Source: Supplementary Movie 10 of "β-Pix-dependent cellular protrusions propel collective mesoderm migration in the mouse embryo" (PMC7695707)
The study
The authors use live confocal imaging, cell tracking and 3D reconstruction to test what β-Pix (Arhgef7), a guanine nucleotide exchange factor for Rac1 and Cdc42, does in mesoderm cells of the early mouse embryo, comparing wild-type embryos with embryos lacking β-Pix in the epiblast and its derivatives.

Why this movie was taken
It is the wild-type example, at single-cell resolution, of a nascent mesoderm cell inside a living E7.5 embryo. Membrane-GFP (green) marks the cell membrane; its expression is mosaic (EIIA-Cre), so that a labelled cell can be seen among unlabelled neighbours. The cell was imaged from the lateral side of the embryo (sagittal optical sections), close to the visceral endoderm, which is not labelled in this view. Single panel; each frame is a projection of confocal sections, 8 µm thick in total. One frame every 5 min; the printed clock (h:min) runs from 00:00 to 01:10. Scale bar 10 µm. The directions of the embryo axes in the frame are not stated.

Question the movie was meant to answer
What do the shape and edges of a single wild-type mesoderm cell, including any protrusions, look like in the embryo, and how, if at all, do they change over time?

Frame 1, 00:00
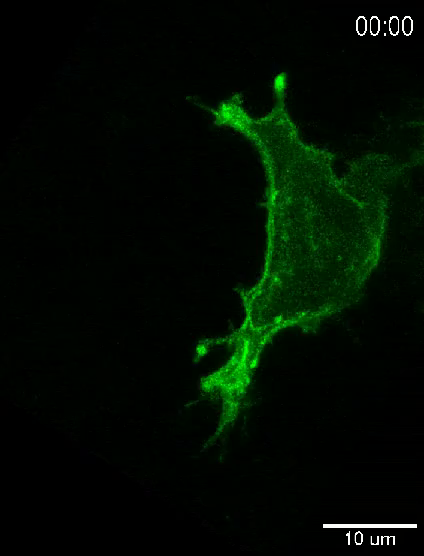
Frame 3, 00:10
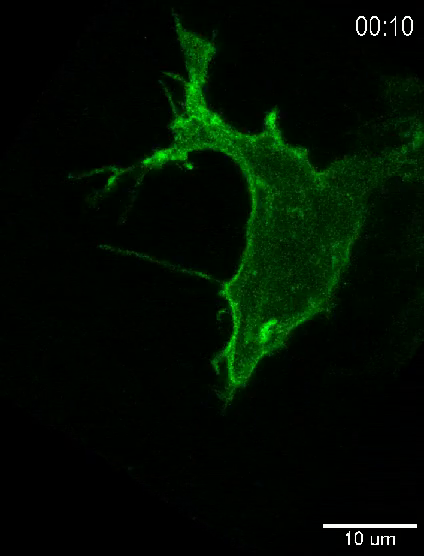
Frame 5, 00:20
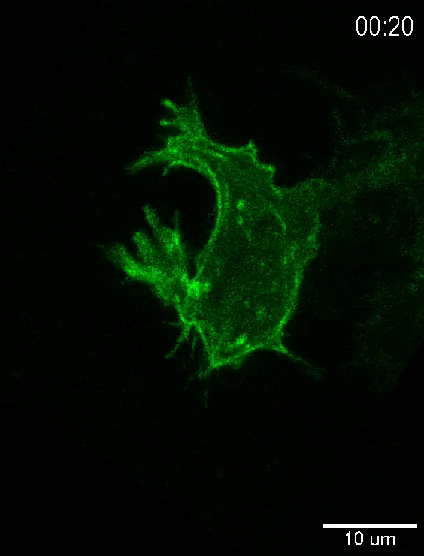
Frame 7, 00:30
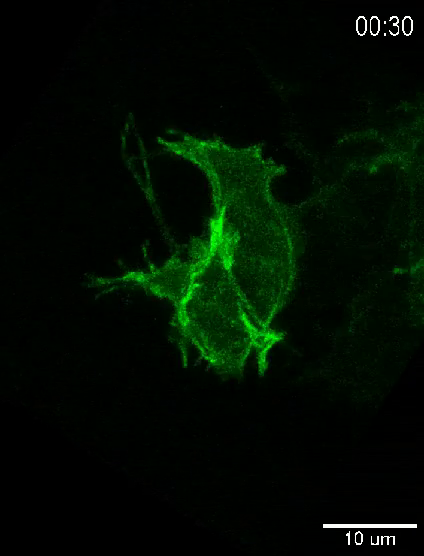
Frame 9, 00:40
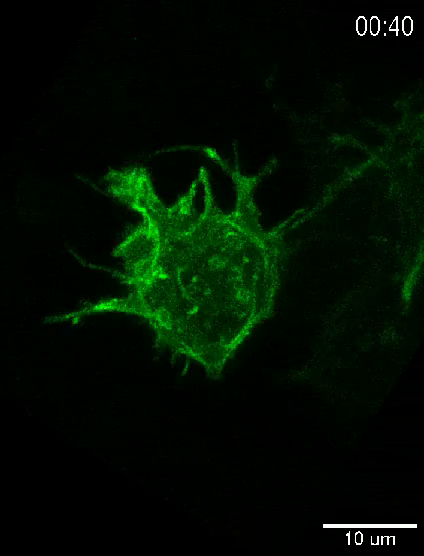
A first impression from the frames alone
Protrusions may be moulded around a rounded unlabelled neighbour rather than reaching into open space. Seen: the margin stays smooth and concave from 00:00 to 00:30. At 00:05 the new arm bends along the rim of the dark space instead of crossing it. At 00:20 the remaining arm and the fan flank that space like a pair of jaws. At 00:40-00:45 a thin thread arches over a dark gap from the tip of the thin stalk toward the fan-side process. A second line runs parallel to the concave edge around 00:20-00:25, as if the margin curved in depth. Known: labelling is mosaic, so dark space can contain cells. Inference: the concavity and arched protrusions may be an imprint of an unlabelled cell, so part of the protrusion geometry would be contact guidance by neighbours. The straight filopodium at 00:10 does cross the dark space, so it would have to pass above, below or between cells. An edge under tension between two anchored points is the main alternative.

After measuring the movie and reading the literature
Cell arm curves beside a gap, not neighbour
In the living mouse embryo one migrating mesoderm cell's concave edge and curved arm look moulded around a hidden round neighbour, but the paper's two-colour pictures of what is evidently the same cell show a small dark pocket inside the arm's bend, with endoderm-labelled tissue beyond it and beside the rest of the edge.

The first reader saw a mesoderm cell whose concave edge and curved arm seem pressed around a rounded cell that carries no label. The shape is real in this one cell. The edge is smooth and concave in all 7 frames from 00:00 to 00:30; an arm bends at 00:05, a straight filopodium crosses the field at 00:10, and a thread arches over a gap at 00:40-00:45. The fitted radius of the middle margin falls from about 32 to 4 um, but my windows were hand-set. The pocket at the arm root is steadier, about 6 um radius in both frames tried, so radius does not exclude an object there.

The green movie cannot tell empty space from an unlabelled cell. The tests needed are a second membrane colour, depth and a tension test. Only the first exists, for 3 of 15 frames. Fig. 4h shows, by pose and timing, the same cell mirrored, with red membrane added. In 3 of 3 frames a black pocket lies inside the bend, with a larger one outside the arm. The tip of the arm and the straight filopodium overlie red texture that the figure labels visceral endoderm. The pocket, about 5-8 um wide by eye, is far smaller than a wild-type mesoderm cell.

Some of the picture goes the other way. Dim-red material lies beside much of the middle margin, and at 0:10 it separates the black core from part of the edge, with a thin red rim on the pocket. Endoderm may therefore touch or shape that part. The figure is compressed and I judged it by eye.

Other movies help little: dark gaps with concave borders occur in 2 of 4 opened (Movies 8 and 11), but their content was testable in none. The paper itself describes spaces between mesoderm and neighbouring layers, crossed by protrusions. Concave arcs between attachments are known in cultured cells; endoderm-facing protrusions are known in mouse mesoderm.

My reading, about 65%, is a stretched cell spanning a small gap toward endoderm. The pocket is seen; its content and the cause of the arc are untested. A dent or vacuole of an endoderm cell is the main rival, about 20%; a rounded mesoderm neighbour about 10%. The moulding idea is not supported for the arm, remains open for the middle margin, and what can be seen of it is already in the source figure. Interest is low.

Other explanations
(1) Imprint of a rounded unlabelled mesoderm neighbour: about 10%. For: smooth arc, persistent pocket, dim-red material beside the middle margin. Against: black pocket in the bend in 3 of 3 two-colour frames; pocket far smaller than a cell; unrecombined mTmG cells should be red (inference from the genetics). (2) Relief, dent or vacuole of a VE cell shapes the edge: about 20%. For: dim red and a thin red rim next to the pocket at 0:10. Against: at 0:05 the arm directly borders black on both sides. (3) Projection through 8 um makes separate depths look adjacent: about 5% as the sole cause, a limit on all readings. (4) Movie artefact or noise: under 1%.

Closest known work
Nearest: PMC6450669 (opened by passages): mosaic membrane-GFP with mTomato in mouse mesoderm; protrusions depend on the adjoining germ layer, dense and thin toward VE; long broad projections in several directions; smoother contours among mesoderm cells. It does not treat arms beside gaps in the passages read. PMC7695707 (source, opened): evidently the same cell, and the mesoderm-VE spaces; no curvature argument found. PMC8391736 (opened by passages): circular invaginated arcs between adhesions, radius rising with span; U2OS cells on patterns. PMC12448319 (abstract only): Xenopus interstitial surfaces. Left as new: only that one arm bends alongside a pocket, which Fig. 4h already shows.

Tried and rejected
Searched the green dark space for a hidden outline by log display, smoothing and grey levels: nothing, but green cannot reveal an unlabelled cell, so it counts for neither side. Falling mid-margin radius as evidence against a neighbour: rejected, windows hand-set, and the arm-root pocket is steadier (2 of 2 frames about 6 um). First frame-2 fit failed, redone. Movie 8: 35 gap segments over 13 frames (repeats, not 35 independent gaps), median equivalent diameter 5.9 um if the bar is 10 um, threshold-dependent; the outside-embryo reference (12.3) was brighter than the gaps (6.6), probably because tissue enters that patch, so brightness is not used as proof of emptiness. Green-only gaps there could hide red-only VE cells. Movie 11: the concavity bounds a dark rounded gap with dim Hex-GFP cells nearby; mosaic labelling leaves its content unknown.

